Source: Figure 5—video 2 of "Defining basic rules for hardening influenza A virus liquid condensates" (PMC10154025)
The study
Influenza A virus forms cytosolic inclusions containing viral ribonucleoproteins (vRNPs, the viral genome segments coated with nucleoprotein, NP) and the host protein Rab11a. The authors change temperature, the amount of vRNPs or Rab11a, or the interactions between vRNPs, and test how the physical properties of the inclusions respond.

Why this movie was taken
It is the endogenous-Rab11a condition, for comparison with cells overexpressing Rab11a; no drug treatment is stated. Live human lung A549 cells were infected with PR8 virus and transfected with mCherry-NP, then imaged about 16 h later. Orange-red is mCherry-NP, a proxy for vRNPs. Green is most likely free GFP, from the stable GFP control line described in the figure legend; the video caption does not say so. Single merged panel; a yellow box marks a region the authors highlight. Acquired at 1 s per frame; the printed clock runs from 00:00:00 to 00:00:14, read as 14 s. The file has 23 frames, about 15 distinct, so some repeat. Scale bar 10 µm.

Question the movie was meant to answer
Over several seconds, how do individual inclusions, especially those in the box, behave in shape, number and contact with one another?

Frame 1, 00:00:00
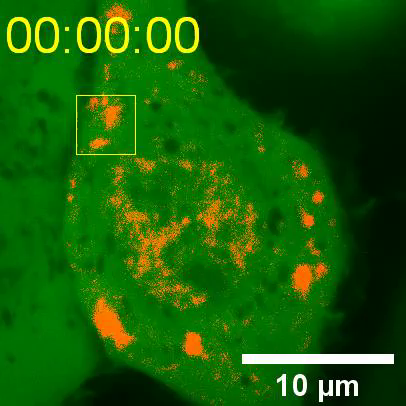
This lung epithelial cell is about 16 h into influenza infection and has vRNPs at both ends of their route. The viral polymerase copies the genome in the nucleus, NP coats the new RNA, and the vRNPs are exported. In the cytosol they bind Rab11a on recycling-endosome membranes and, in other work, gather near endoplasmic reticulum exit sites into inclusions without a surrounding membrane (PMC6456594), where the eight different segments are thought to meet before packaging at the plasma membrane. mCherry-NP reports this pool, although NP not bound in vRNPs would also glow.

In the nucleus, mCherry-NP forms a patchy network around NP-poor areas, some probably nucleoli, so the nucleus still holds much NP. In the cytosol, NP is concentrated in separate inclusions, from small puncta to bodies 1 to almost 4 µm long, many near the cell edge. Some are compact and rounded, but the largest is elongated and lobed, perhaps because inclusions have met or are being pulled. The probable free GFP fills cytosol and nucleus, outlining the cell.

The boxed group has a larger irregular inclusion, smaller ones touching or nearly touching it, and a separate elongated one. With Rab11a at its natural level, the test is whether they fuse, divide and relax like liquid droplets, or keep their shapes like stiffer aggregates. One frame cannot tell.

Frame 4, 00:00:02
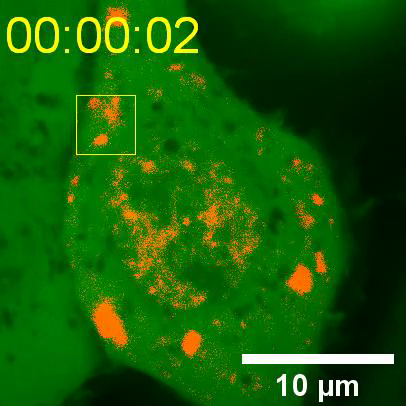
The inclusions are changing shape within one or two seconds, which favours loosely held, deformable material over stiff aggregates. In the box, the larger inclusion joins the small one above it by 1 s. By 2 s the group has become looser and dimmer, with faint NP reaching toward its left-hand neighbour, so some of it may also have left the focal plane. The separate elongated inclusion shortens from about 1.2 to 1.0 µm, becomes a plumper oval and shifts slightly toward the group.

Elsewhere, the largest inclusion draws in its lower lobe, shortening from 3.7 to 3.3 µm, as a liquid would under surface tension. Other inclusions do not simply round up: beside the large one at the cell edge opposite the box, small puncta line up at 1 s and gather into a rod about 1.5 µm long by 2 s, and a nearby inclusion stretches and loosens into fainter patches. Such stretching probably reflects pulling on the Rab11a membranes, by motors or by the endoplasmic reticulum that inclusions sit on, though movement through the focal plane could mimic some joining or splitting. The nuclear NP network keeps its layout and the cell does not drift, so the inclusions themselves are moving.

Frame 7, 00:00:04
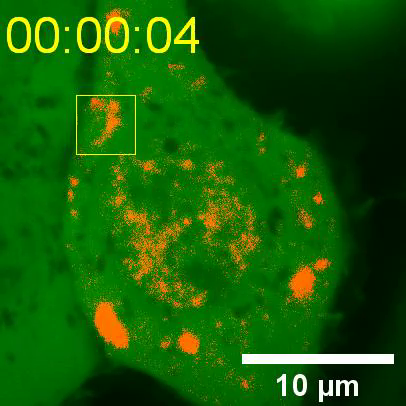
The boxed inclusions are now joining: the separate oval stretches toward the group and meets it by 3 s, and by 4 s the two form one curved strand about 3 µm or more long. The NP signal then thins at the oval's far end and is stronger along the middle, as if vRNP material is being drawn into the group, though part of the oval may have left focus. The strand has not rounded up, so contact is quick but full coalescence is not. Probably Rab11a membranes, or pulling along the cytoskeleton, keep it extended.

Two compact inclusions lose sharp outlines within a second. The one below the nucleus is notched at 3 s and nearly round by 4 s, which fits a brief deformation followed by surface-tension relaxation, while a small punctum gathers beside it. The one nearest the opposite cell edge turns angular at 3 s and loses its corners by 4 s, but becomes slightly longer rather than rounder. The rod beside it shortens and pivots close against it without clearly merging, so proximity alone does not ensure fusion. The largest inclusion smooths but stays elongated, suggesting slower relaxation or a physical constraint.

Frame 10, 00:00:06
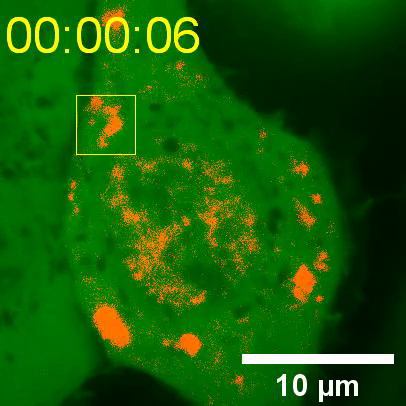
The boxed inclusion is exchanging contacts while drawing its own material together. By 5 s its upper end arches over to meet the left-hand neighbour, but by 6 s that neighbour is a compact body again, with at most a faint link. Its lower end does the opposite: a small lobe is almost pinched off at 5 s and is reconnected at 6 s. Meanwhile the middle of the strand thickens. This fits cohesive vRNP material flowing inward while something, probably Rab11a membranes or motors, holds the ends out. NP signal in the box also rises by about a tenth, so some material may be entering the focal plane. The broken link could be real fission or a thin bridge leaving focus.

Below the nucleus, the punctum beside the compact inclusion is linked to its side by 5 s, making a short tail that persists at 6 s: a new contact that does not yet disturb the rounded body. The largest inclusion, briefly notched at 5 s, is smoother and plumper by 6 s, as expected of a slowly relaxing liquid. The inclusion near the opposite cell edge does the reverse, turning lobed and then narrow. Its small neighbour loosens into two spots and draws away unmerged, which again suggests that active forces compete with surface tension.

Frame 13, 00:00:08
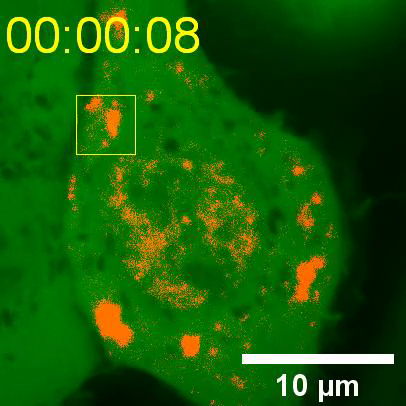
The inclusions keep making and losing contacts, and the clearest gain is near the opposite cell edge. The small neighbour that had drawn away compacts beside the larger inclusion at 7 s and is continuous with its upper end by 8 s, through a link about 0.6 µm wide. The larger body is itself long and narrow-waisted and the neighbour keeps its own outline, so this is firm contact, without evidence that their contents have pooled.

In the box, the strand pulls into a compact spindle about 2 µm long. Its upper arch is lost, leaving a punctum above the tip, and its lower lobe narrows to a punctum that is separated by a dim gap at 8 s. The left-hand neighbour stays apart by nearly half a micrometre. Cohesion could retract the middle while the ends pinch off, unless the connecting strands left focus. Below the nucleus, the side tail shortens at 7 s and is gone by 8 s. The inclusion may have absorbed it, a small fusion completed within about three seconds of contact, but the body does not grow, so loss from focus remains possible.

The largest inclusion kinks and becomes waisted again, so its smoothing at 6 s was not steady relaxation: probably motors or attached Rab11a membranes keep deforming even this large, fluid body.

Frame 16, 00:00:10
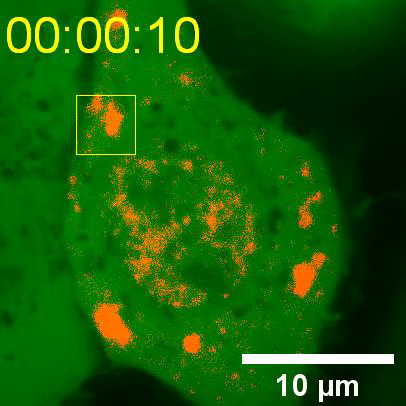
Several inclusions are becoming more compact, as cohesive, fluid vRNP material should when deforming forces ease, but the contacts between them stay incomplete. The inclusion below the nucleus goes from squarish to oval to nearly round by 10 s, while its visible area falls by about a fifth and its signal dims, so part of this rounding may be the body sinking out of the focal plane. The largest fills in its waist but stays oblong.

Near the opposite cell edge, the larger inclusion thickens and shortens into a wedge. Its small neighbour loosens at 9 s, when the link thins to about 0.3 µm, and is more firmly joined again at 10 s through a neck about 0.6 µm wide. The two stay in touch and keep separate outlines, probably because Rab11a membranes or motors still hold the smaller one. Just above, two inclusions become linked by a thin curved strand, a fresh contact.

In the box, the spindle takes the punctum above it into its tip and broadens, while its left-hand neighbour lengthens and closes to about 0.1 µm from it. The lower punctum is gone by 9 s. No NP signal is lost from the box as it goes, so it may have been taken into the spindle between frames, though movement or loss of focus is possible.

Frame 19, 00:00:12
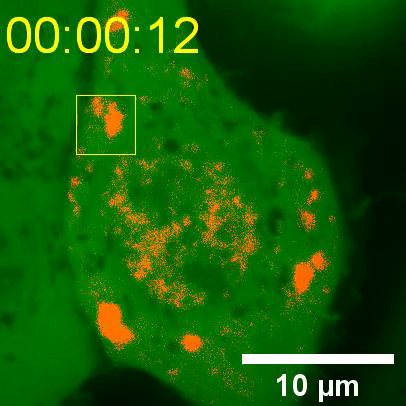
Inclusions keep deforming as fluid bodies, but the longest-lived contact is holding. Near the opposite cell edge, the small neighbour stays joined to the larger inclusion at 11 and 12 s. By 12 s both have drawn in, one to a smooth oval and the other to a compact ball, with a dimmer seam between them. Surface tension would round each partner in this way, and the surviving seam suggests that something, perhaps membrane between them, keeps their contents from pooling. Just above, the strand linking two inclusions shrinks to a faint bead at 11 s and is gone by 12 s, a contact lost, though a thin bridge could also have left focus.

The inclusion below the nucleus stretches obliquely at 11 s and is nearly round again at 12 s, a quick recovery. The largest instead becomes notched and then bends into a boot shape, so forces probably still act on it.

In the box, the left-hand neighbour remains beside the spindle. It leans obliquely toward the spindle's upper end at 11 s and lengthens alongside it at 12 s, always within about 0.2 µm and joined only by faint, scattered NP, without clearly fusing.

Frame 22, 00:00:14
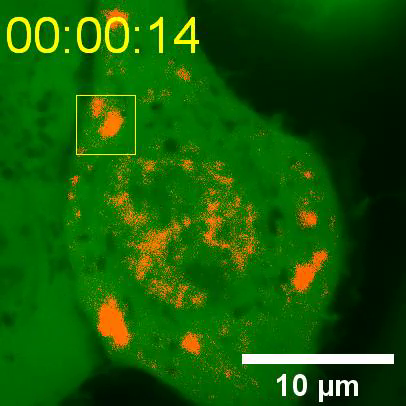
The inclusions end the movie still fluid and still being reshaped. Near the opposite cell edge, the small neighbour flattens against the larger inclusion at 13 s, and by 14 s it extends from it as a tapered arm with a clear neck, still joined and still distinct. Just above, one inclusion rounds up while the one over it scatters into faint spots, through real dispersal or loss of focus.

In the box, the left-hand neighbour touches the spindle's upper end at 13 s, and by 14 s a gap of about 0.4 µm separates them. In that same second the spindle pulls in its upper tip and becomes a short, plump bean about 2 µm long, as surface tension would produce, so retraction of the tip probably broke the contact. The largest inclusion straightens and then tapers at its upper end, and the one below the nucleus turns angular again.

Over 14 s, with endogenous Rab11a, inclusions deform, touch and part within seconds but seldom coalesce into one sphere. That fits liquid-like vRNP material probably tethered to, and pulled by, moving Rab11a membranes. In other work, depolymerizing microtubules, but not actin, greatly reduced such fusion and fission (PMC6456594).

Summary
In this infected lung cell, vRNPs assembled in the nucleus reach the cytosol, bind Rab11a on recycling-endosome membranes and gather into inclusions, where the genome segments are thought to meet before packaging. mCherry-NP reports this pool, including any NP outside vRNPs. Over 14 s the nuclear network kept its broad layout while the cytosolic inclusions were constantly reshaped.

In the box, the separate oval joined the larger inclusion by 3–4 s. The curved strand then drew into a spindle by 8 s, took in an upper punctum by 10 s and became a plump bean by 14 s. Its left-hand neighbour made contact at 5 s, lay almost against it from 10 s, touched again at 13 s and was about 0.4 µm away at 14 s. Near the opposite cell edge, a small neighbour joined its larger partner by 8 s and stayed linked to the end, through a neck that thinned and thickened. Below the nucleus, a small punctum attached to a compact inclusion by 5 s and was gone by 8 s, perhaps absorbed. The largest inclusion alternately smoothed and notched. Cohesion probably draws material together while motors or moving Rab11a membranes pull it apart.

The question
With endogenous Rab11a, inclusions change shape within seconds, and they touch, join and separate. In the box, about four bodies at 0 s become two main ones by 14 s. The oval joins by 4 s and the merged body is compact by 14 s, but the left-hand neighbour stays distinct. The pair near the opposite edge shows contact lasting at least six seconds without coalescence.

The movie answers the question partly. Deformation and contact are clear, and they fit liquid-like material. In another movie of the study, inclusions hardened with nucleozin hardly change outline over a similar time. True fusion and fission are less certain, because a single plane cannot exclude focal drift and NP does not show the membranes. NP signal in the box rises by about a fifth between 4 and 8–14 s, and the inclusion below the nucleus loses about 30% of its area over the movie, so some material probably crosses the focal plane. The comparison with overexpressed Rab11a needs the other movie.

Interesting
1. Large inclusions deform without travelling. The centre of the largest stays within about 0.2 µm while its outline changes. It may be anchored to the endoplasmic reticulum, where inclusions of this kind form (PMC6456594), or to the cytoskeleton. I am fairly sure of the behaviour, less so of the cause. Depolymerizing microtubules, but not actin, is known to reduce fusion and fission of inclusions (PMC6456594), so track centre and outline in 3D before and after microtubule loss, with the reticulum labelled.

2. Some neighbours touch repeatedly or for seconds without pooling their contents, in the box and near the opposite edge. Inclusions contain clustered vesicles (PMC10695400), so membranes between them could block mixing, or contact may be too brief. I am moderately sure. Photoconvert NP in one partner and see whether it enters the other, with Rab11a imaged alongside.

3. A row of two or three small puncta along the cell edge below the box persists throughout, changing in detail but not spreading away. It may mark a transport track, a membrane-docking zone or simply thin cytoplasm. I am unsure. Image NP with microtubule and plasma-membrane markers, then use electron microscopy on the same site.

